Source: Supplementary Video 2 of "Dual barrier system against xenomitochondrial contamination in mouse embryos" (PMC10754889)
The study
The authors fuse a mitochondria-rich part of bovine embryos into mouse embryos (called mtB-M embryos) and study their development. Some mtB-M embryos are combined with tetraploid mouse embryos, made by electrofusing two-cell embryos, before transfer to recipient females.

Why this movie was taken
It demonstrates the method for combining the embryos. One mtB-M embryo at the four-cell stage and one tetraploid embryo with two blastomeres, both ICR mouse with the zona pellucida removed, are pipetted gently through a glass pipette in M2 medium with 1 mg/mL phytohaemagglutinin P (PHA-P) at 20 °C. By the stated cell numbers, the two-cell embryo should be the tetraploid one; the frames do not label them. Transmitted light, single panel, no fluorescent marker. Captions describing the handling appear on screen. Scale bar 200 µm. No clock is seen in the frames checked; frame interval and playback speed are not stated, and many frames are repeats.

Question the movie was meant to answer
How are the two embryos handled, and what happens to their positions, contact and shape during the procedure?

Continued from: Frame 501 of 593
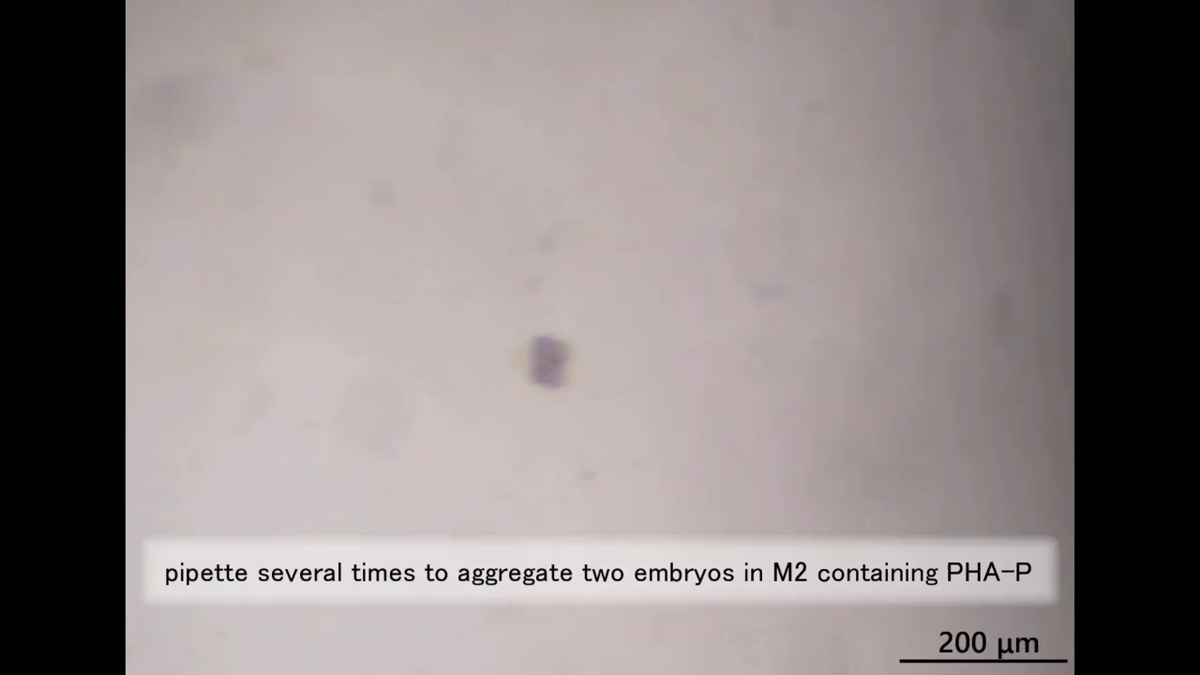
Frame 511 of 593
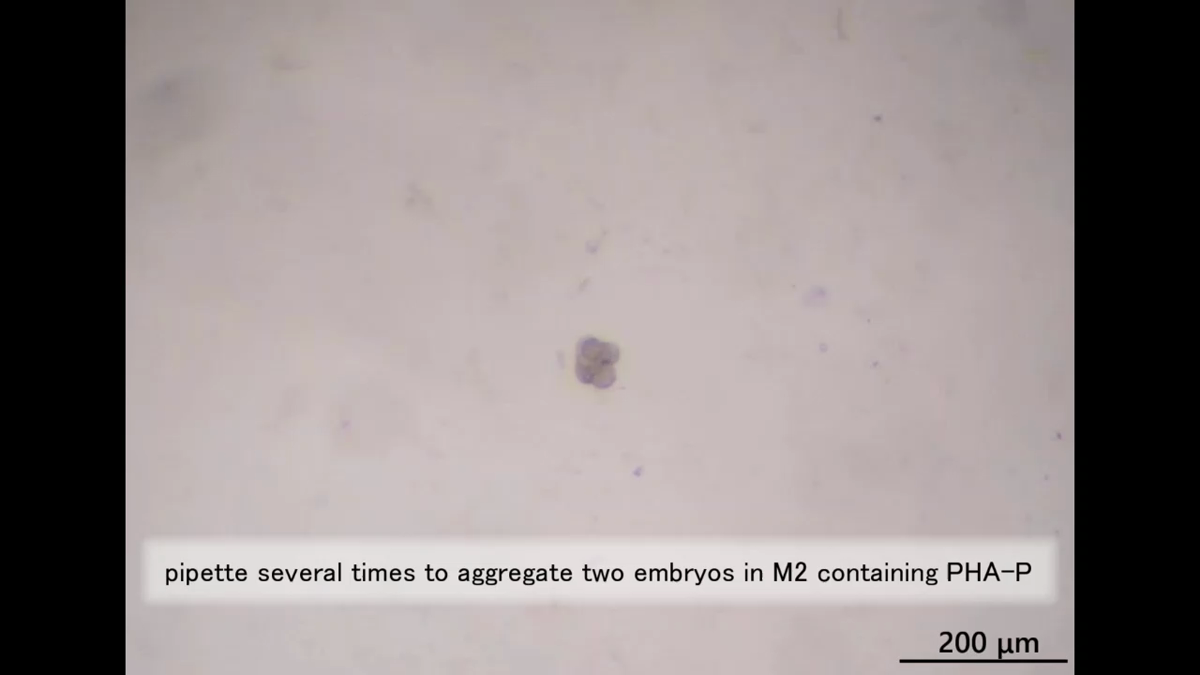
The cells remain a single lobed aggregate in still medium, with no pipette nearby to confine them, and sharper focus now shows at least four rounded lobes around a darker, overlapping centre. The cluster measures about 55 by 70 µm, essentially its earlier size, so the cells have neither sprung back into the 100–110 µm chain nor spread apart. Nearby specks share its apparent move of about 57 µm, so the view or dish moved rather than the embryos.

Stability without confinement fits PHA-P cross-linking of surface glycans, although nothing now pulls on the contacts. Clefts between lobes remain clear, confirming that the earlier smooth outline was defocus: cortical tension still keeps the cells rounded, without visible compaction or fusion. Six outlines still cannot be separated, but back in focus the aggregate blocks as much light as the six-cell chain did and about twice as much as either embryo alone. Cells stacked in depth, with the tetraploid pair among them, explain this far better than a loosely packed four-cell embryo.

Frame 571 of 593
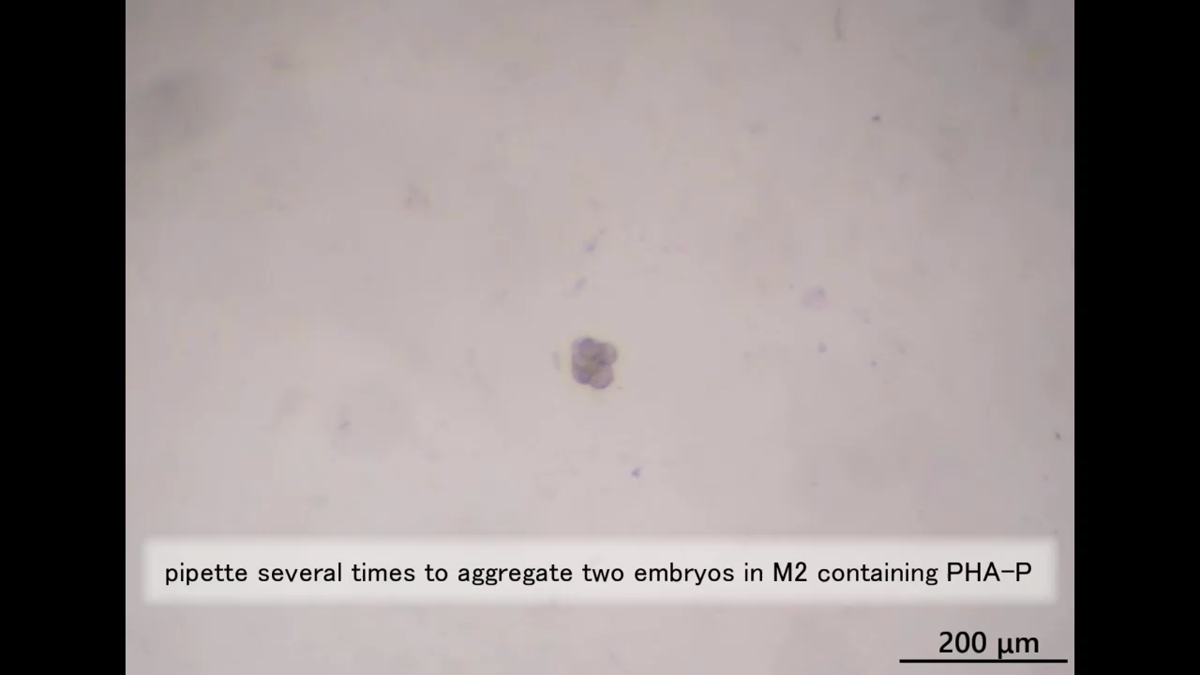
The aggregate stays intact and visibly unchanged: it still measures about 55 by 70 µm, keeps its lobes in the same arrangement, and sheds no blastomere. Its drift of only a few micrometres is shared by nearby specks, so the dish or view moved, not the cells. With no pipette confining them, the cells neither separate nor round up as a single mass. This fits PHA-P holding their surfaces together, but still medium does not test that bond.

The clefts between lobes persist, so there is still no sign of compaction, fusion or division. None would be expected in a short interval: cleavage and the later E-cadherin-driven compaction take hours in mouse embryos, and here the cells are still before that stage. In other aggregation chimeras, culture lets cadherin adhesion replace the lectin's provisional link and merge the embryos into one morula, which this movie does not show. The aggregate still blocks as much light as both embryos did together, so the tetraploid pair is very probably still part of it, although its cells cannot be picked out one by one.

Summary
Removing the zona exposes the blastomere surfaces, so PHA-P can bridge surface glycans wherever two embryos are pressed together; the pipette supplies that contact. No clock is shown, so times are frame numbers. The four-cell mtB-M embryo and two-cell tetraploid embryo began apart (1–141) and were drawn up in turn, tetraploid first (211–251). After a fade between two scenes (261–291), they emerged separately, then came to lie beside each other (301–321) and were drawn up again. Repeated flow reversals then produced an end-to-end chain of six visible cells (351–361), which apparently passed through the glass again and swung as a unit (391–421). By 451 the cells formed a compact cluster, which survived another passage (471–491) and kept its form without the pipette (501–593). Cell outlines stayed rounded, with no visible division, fusion or compaction. This fits provisional lectin bridging, with cadherin-driven integration of the embryos still to come, although the movie measures neither.

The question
The movie answers this well for handling and shape, less so for adhesion. It shows repeated aspiration and expulsion, and the change from separate embryos (1, 301) to a touching chain with all six cells visible (351–361). Joint movement (401–421) and persistence after the pipette left (501–593) make adhesion likely. In shape, the group changed from a chain 100–110 µm long to a lobed cluster of about 55 by 70 µm, while individual cells stayed round. Six outlines cannot be counted in the cluster, but when in focus it blocks about as much light as the chain did (within about 7%) and about twice as much as either embryo alone at 311, so both embryos are very probably in it. Fades and hidden passages obscure when they joined, and no comparison without PHA-P isolates its role.

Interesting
The chain became a compact cluster between 421 and 451, while hidden. Flow may have folded it, with lectin then locking in the wider contact. The unchanged light blocked by a smaller outline makes repacking, and not loss of an embryo, nearly certain; its cause is less so. Labelling each embryo, focusing through the cluster and pipetting with or without PHA-P would test this.

The embryos have similar total volumes, judging from cell diameters (about 27 and 33 µm). In the paper's other movie, the bovine fragment looks like only about 6% of the mouse embryo's volume, and the caption calls it as large as a polar body. An addition that small would change cell diameter by about 2%, too little to see here. Confidence is moderate, from one pair and one fragment; measuring volumes before and after fusion would help.

Both embryos look too small: mouse two-cell blastomeres usually approach 50–60 µm. The other movie has the same shortfall against its own scale bar, with a mouse embryo near 46 µm in equivalent diameter and a bovine embryo about 108 µm across including its zona, where roughly 70 and 150 µm would be usual. Two species shrinking by a similar factor is unlikely, so a scale-bar error is likelier; ratios would survive it, but absolute sizes would not. A stage micrometer would settle it.

